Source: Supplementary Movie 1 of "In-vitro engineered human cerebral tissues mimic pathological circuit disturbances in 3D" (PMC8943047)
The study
The authors grow 3D neural tissues from human induced pluripotent stem cells. Cells are dissociated after neural induction, suspended in Matrigel and left to reaggregate during differentiation (a method they call MARC). They examine the cell types, activity and connectivity of these tissues, and use them in work on a network disorder, epilepsy.

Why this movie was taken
It is part of the basic functional description of a single intact tissue, at week 4 of culture, with no drug treatment described. The tissue was loaded with the calcium dye Fluo-4 (shown in grey, brighter when intracellular calcium rises). Imaging is live widefield epifluorescence of the uncut tissue, so out-of-focus light is present. Single panel; one frame every 10 s, 61 frames; the printed clock runs from 00:00 to 10:00, read as min:s. Scale bar 100 µm.

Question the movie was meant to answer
Does the calcium signal of cells in the intact tissue change over time without stimulation, and if so, where, when and how are changes in different cells related?

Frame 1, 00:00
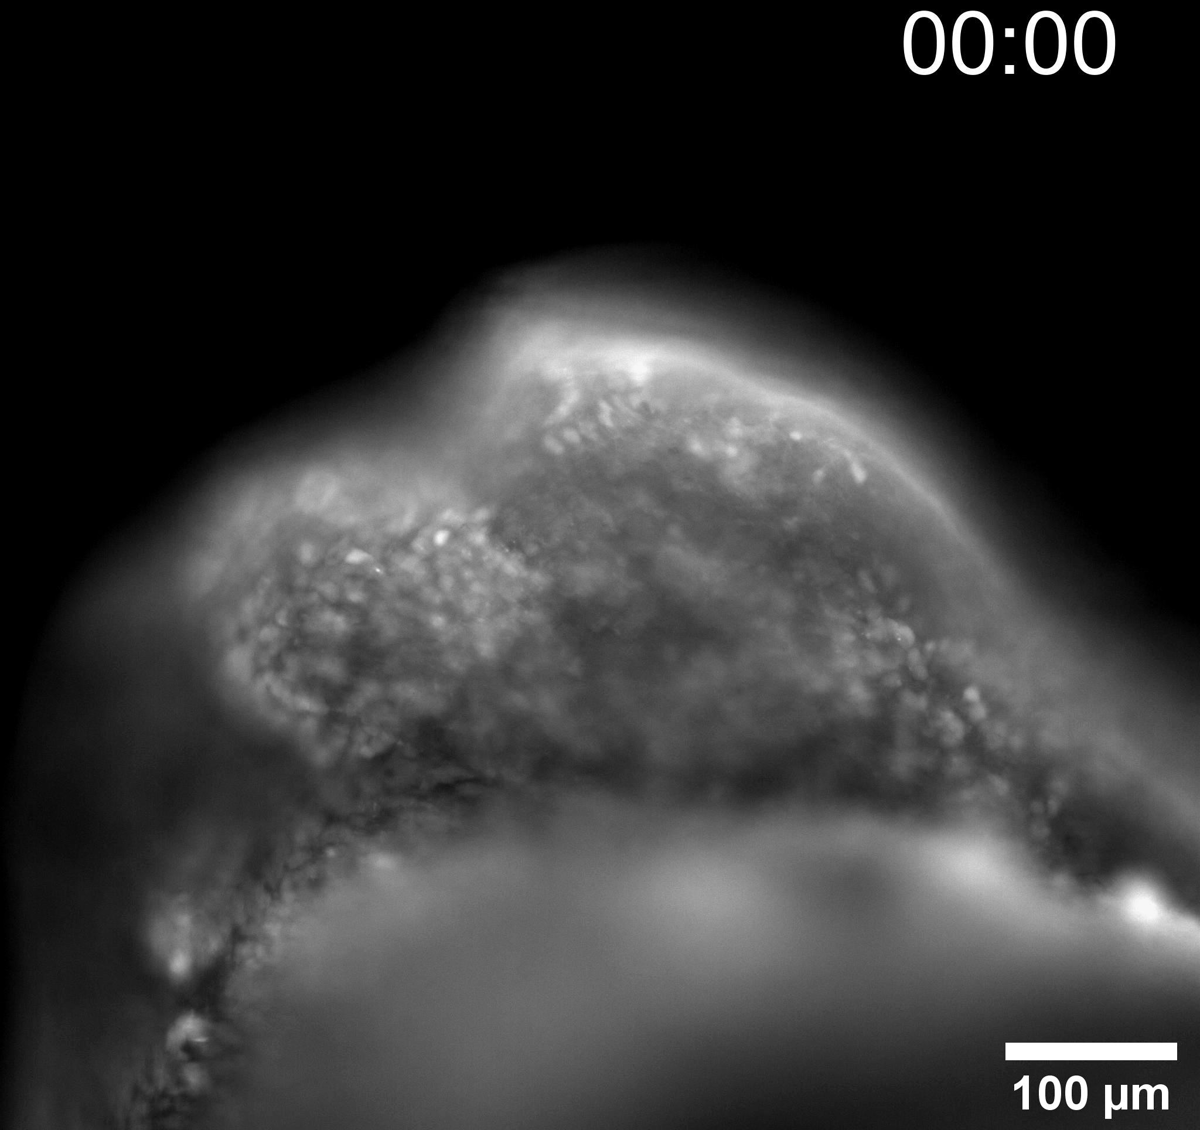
The tissue is a human neural aggregate, four weeks into differentiation, in which dissociated progenitors have reassembled in Matrigel. At this age such cultures typically mix cycling progenitors, young neurons and perhaps early glia, though Fluo-4 cannot tell them apart. Resting cells hold cytosolic calcium near 100 nM by pumping it out or into the ER. It rises when voltage-gated channels or transmitter receptors open, or when IP3 releases the ER store. Neuronal firing usually gives transients lasting about a second or a few, while progenitors and glia often produce slower ones, sometimes spreading through gap junctions or ATP. Sampling every 10 s therefore favours slow events and will miss or blur most individual firing events.

The cells have taken up and retained dye, which suggests largely intact membranes. Packed somata roughly 10 µm across resolve in a side lobe and along the flanks of a rounded bulge, whereas the bulge's centre is dimmer and diffuse, and the large mass beneath it is out of focus. A few cells stand out, but one frame cannot separate high calcium from heavier loading, dying cells or overlying tissue. This is the baseline: activity, and any coupling between cells, must show as change from here.

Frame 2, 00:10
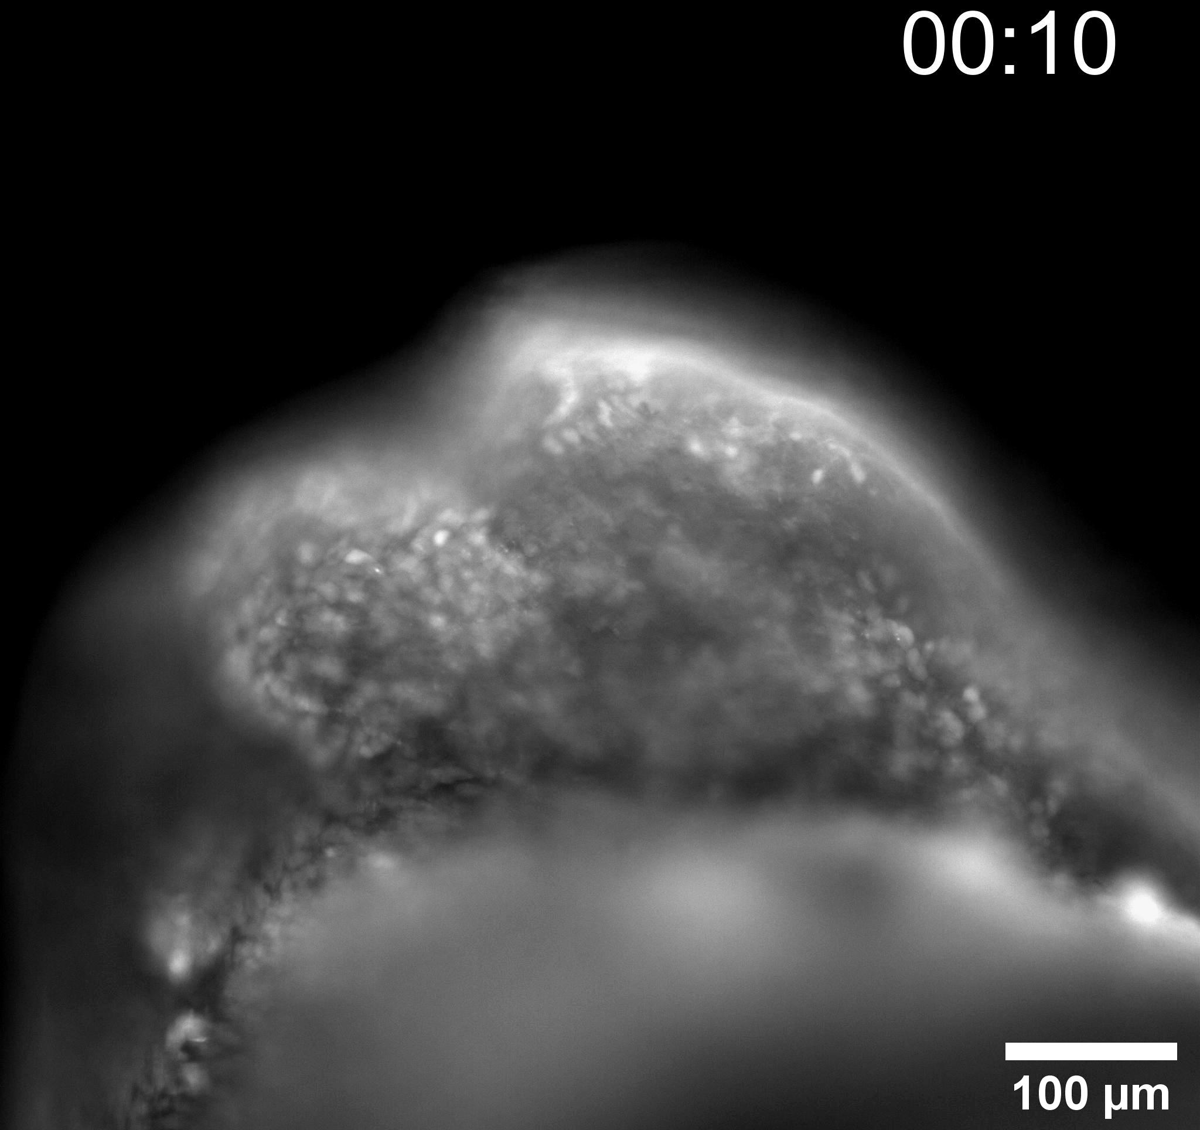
Individual cells are already changing their calcium without stimulation, and not all in the same direction. Near the bulge's outer margin, a small soma that was bright at the start is dimming, and so is an elongated cell about 45 µm further out, while a third soma about 27 µm from the first has brightened by roughly a fifth within one 10 s step. Neighbours between them hold steady, so a focus shift or bleaching is unlikely to explain opposite changes this local. The two dimming cells were probably caught with raised calcium that their pumps are clearing into the ER or out of the cell; in the third, channel opening or store release probably raised it. A large rounded, blurred profile at the top of the side lobe loses a little of its outline, too little to call a calcium change while the tissue also shifts slightly. Most of that lobe's packed somata, including its brightest cell, barely change; that steady brightness may reflect dye loading or sustained high calcium.

The glow at the bulge's apex is slightly stronger, but so is the rest of the tissue, so this reports illumination or display rather than deep cells becoming active. Two samples cannot give event durations, identify neurons, or show whether the local changes are linked.

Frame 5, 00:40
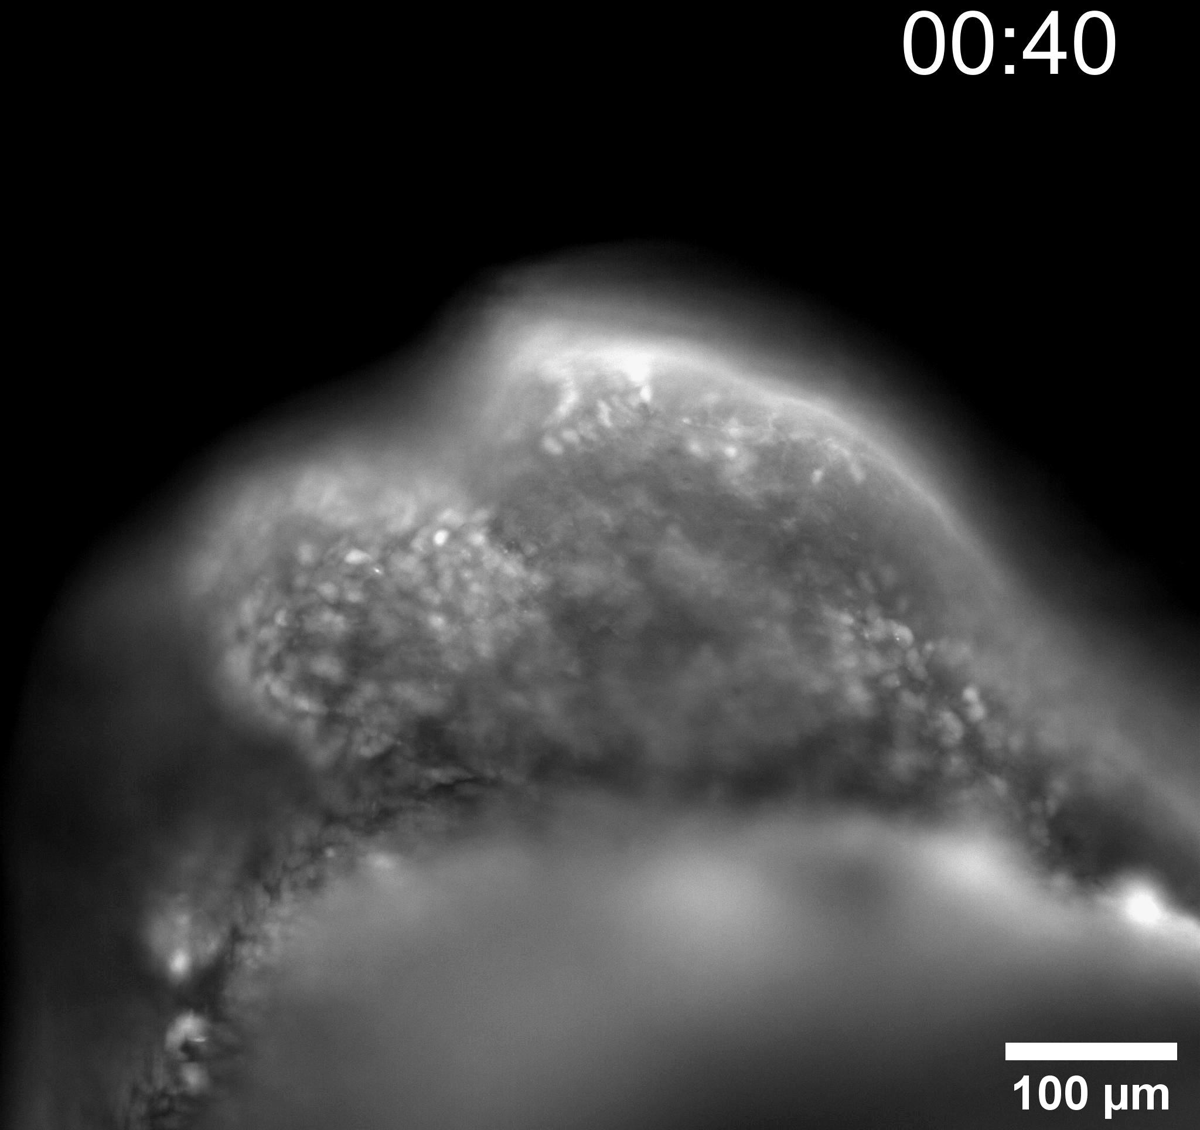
Separate cells keep raising and clearing calcium at different times, so activity is local and asynchronous. By 00:40 a soma just beneath the bulge's apex has brightened by about a quarter within one 10 s step, while adjacent somata hold steady. A small spot about 27 µm from it and a thin line running on from there brighten in the same step; these are probably a process of the same cell, so calcium rises in soma and process together at this sampling.

About 110 µm away, the marginal soma that lit up at 00:10 is clearing slowly, with roughly a third of its rise left at 00:40. Its signal thus outlasts a single brief neuronal transient; it probably reflects repeated firing, or store release slowly cleared by pumps, and could come from a neuron, progenitor or glial cell. The two marginal cells that were bright at the start have settled by 00:30. A cell at the far edge of the underlying mass rises by about 40% at 00:30 and is weaker at 00:40.

The side lobe barely changes, and no front of rising calcium spreads between cells, though 10 s sampling could miss fast coupling.

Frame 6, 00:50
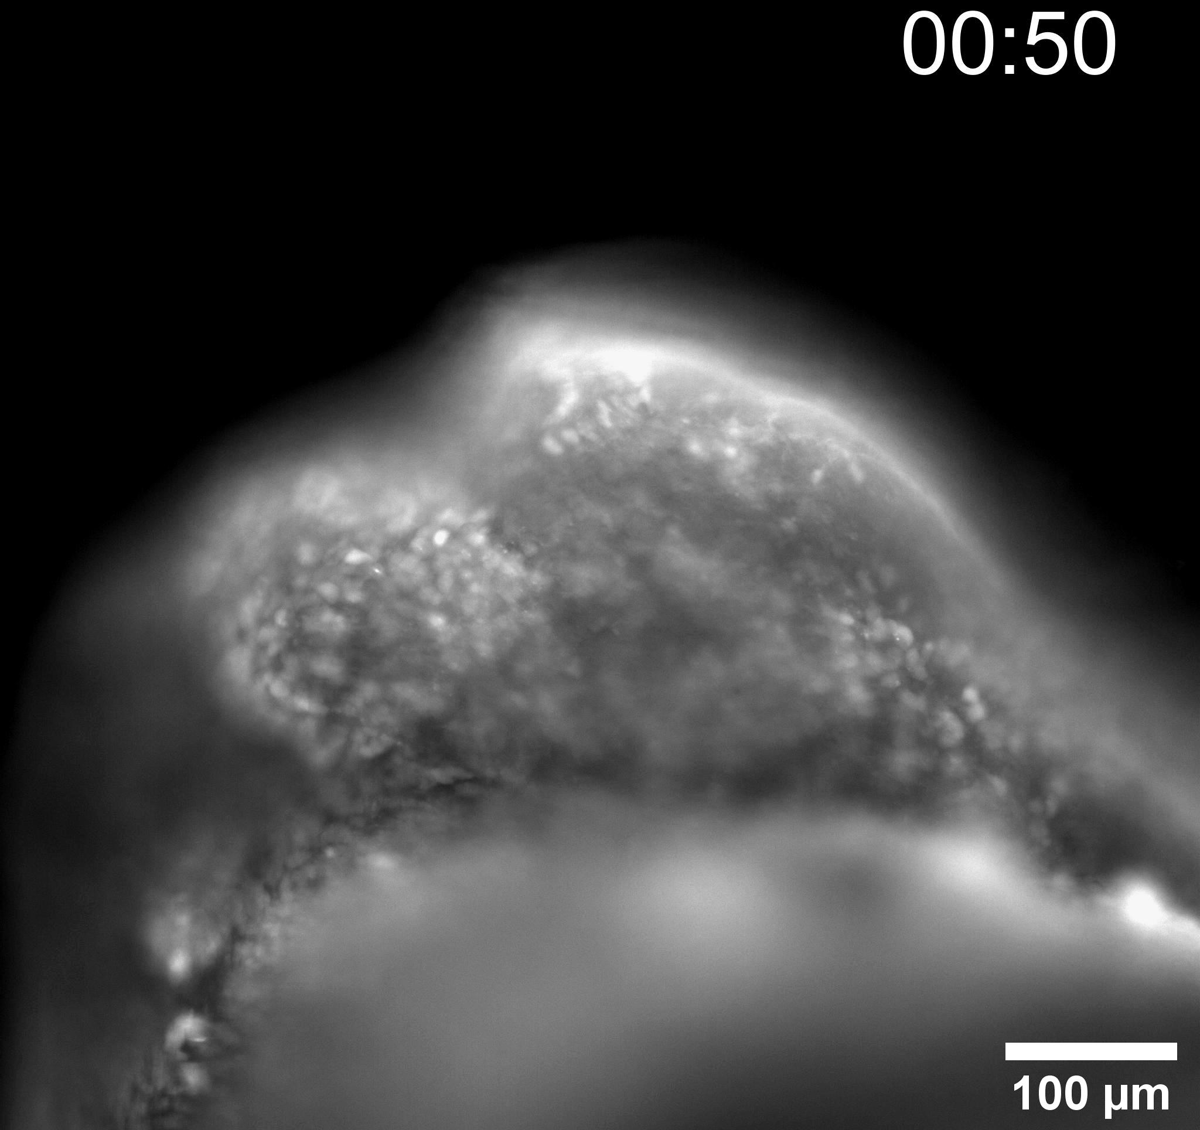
The soma beneath the bulge's apex is now clearing the calcium it gained at 00:40, and no cell close by takes up the rise. About two thirds of its increase remains after 10 s, which fits pumping and ER uptake over some tens of seconds, or firing that tapers off, rather than a single brief neuronal transient. The spot on its probable process fades alongside it, as expected if both belong to one cell.

The far-edge cell is back close to its starting level, about 20 s after its peak, and the slow marginal soma continues to decline. The whole tissue looks brighter than at 00:40, but dim and bright regions all step up together within 10 s, from the side lobe to the underlying mass. That is much better explained by illumination or display than by every cell admitting calcium at once. The rounded profile atop the side lobe gains with the rest and shows almost no rise of its own, so it gives no clear calcium event here. Activity still appears local.

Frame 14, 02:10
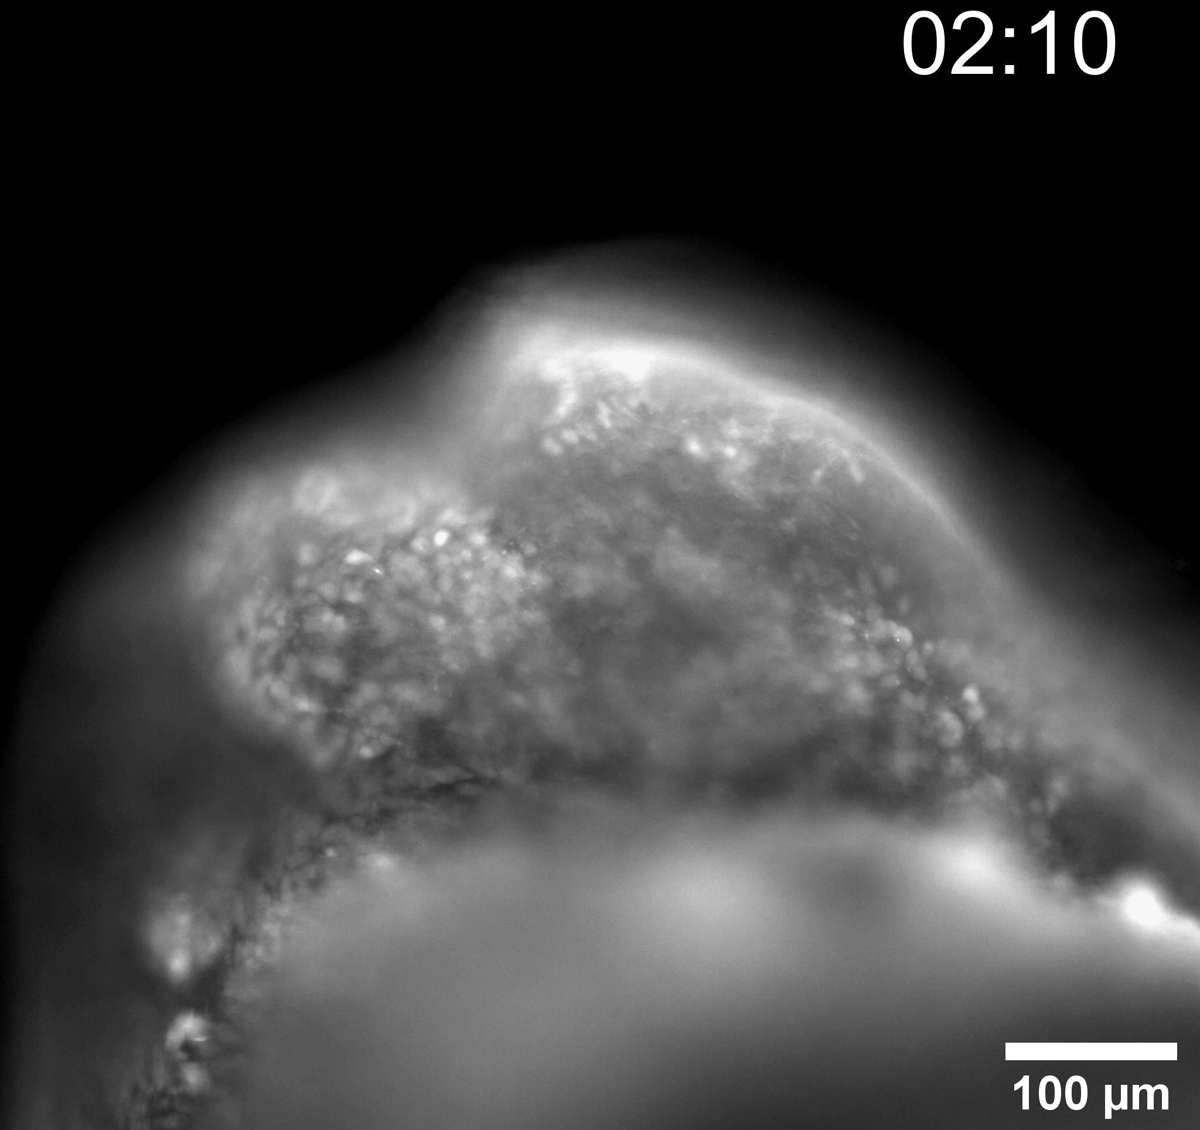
Two sites near the bulge's outer margin now raise calcium in lockstep, the first sign of related activity. Both are quiet at 01:10 and bright at 01:20, by roughly 20–30%: the elongated outer cell and the small soma about 45 µm from it toward the apex. They then fall in parallel, with a time constant near 20 s, and are close to their starting levels by 02:00. A thin line joining them brightens in the same step, so they are probably one cell with a long process, or two cells in direct contact. Calcium entry along a shared process, a gap junction or a synapse could link them; the near-identical decay makes unrelated coincidence less likely. These were also the two sites already dimming at the start.

The soma lying between and just below them does not join in at 01:20 and rises alone at 01:50, so proximity is not enough for coupling. The rounded profile atop the side lobe gains contrast at 01:10 and then loses it gradually, a weak but local rise. At 02:10 a soma beneath the apex brightens slightly; it is a different one from that active at 00:40. Most of the lobe's packed cells remain steady, and nothing spreads across the bulge.

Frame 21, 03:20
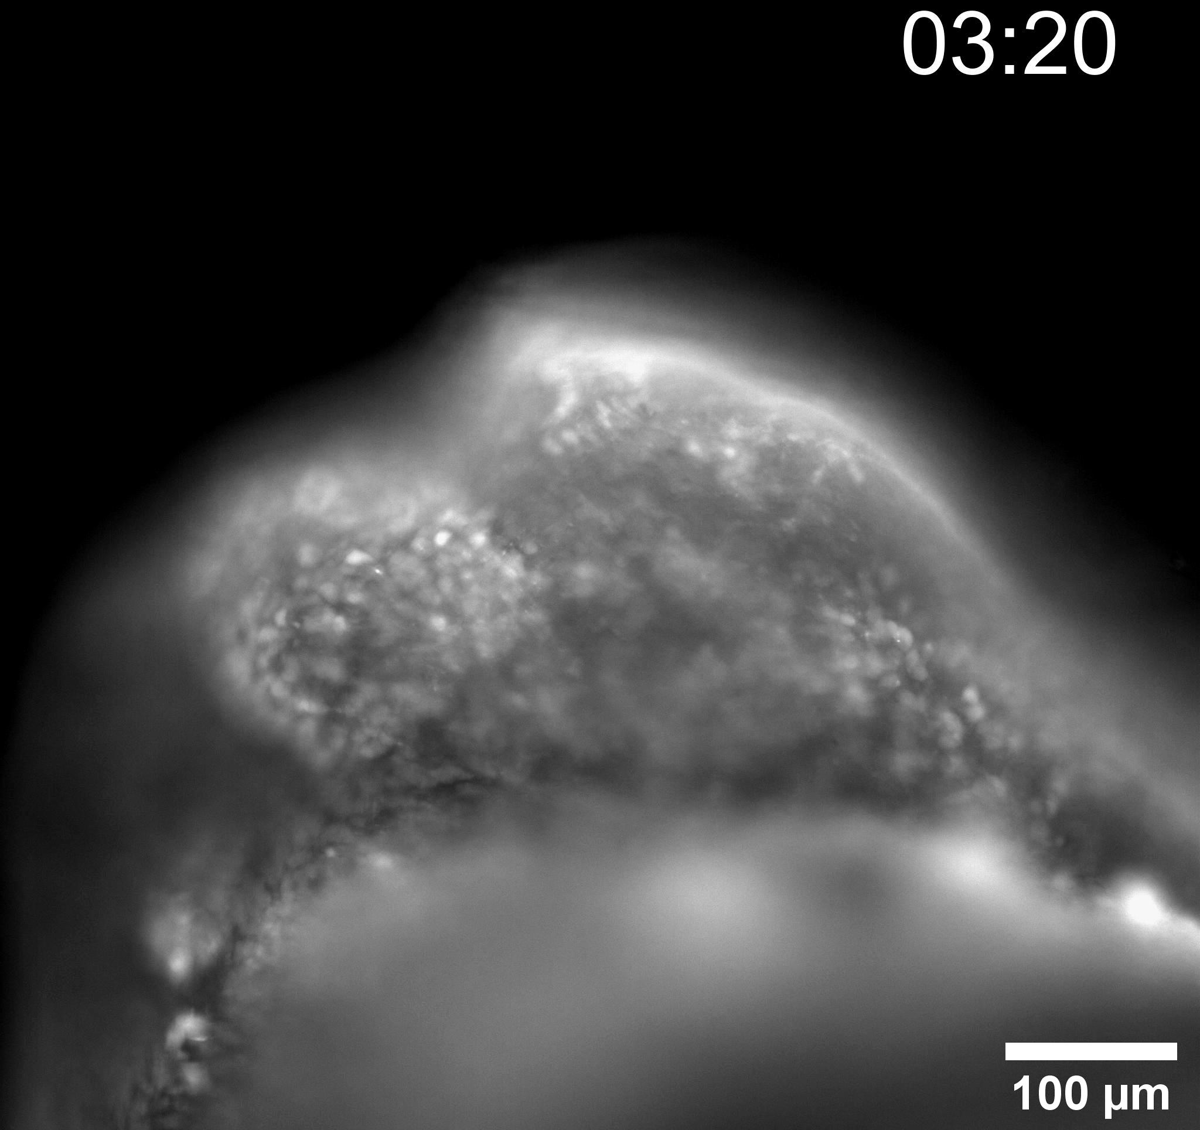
The linked pair near the bulge's outer margin fires together again: the elongated cell and its partner both rise by about 20% at 03:00, in the same 10 s step, and are falling together by 03:10. A second joint event 100 s after the first makes chance an unlikely explanation and supports one cell with a long process, or two cells in direct contact. The soma between them rises at 02:50, one sample earlier, but its event at 01:50 had no such follower. A small cell on the opposite side of the apex, about 160 µm away, also brightens at 03:00; this single coincidence may be chance.

The far-edge cell of the underlying mass surges by over 40% at 02:20 and is near its starting level by 03:00. A rise within 10 s and a fall over some tens of seconds fit rapid entry or store release followed by slower pumping and ER uptake, though tapering firing could look similar. It is probably the cell that peaked at 00:30, so it recovered within about two minutes.

In the side lobe, one small soma beside the brightest cell brightens gradually from 02:40 and stays raised at 03:20, a slower change than the marginal transients. No wave links these sites.

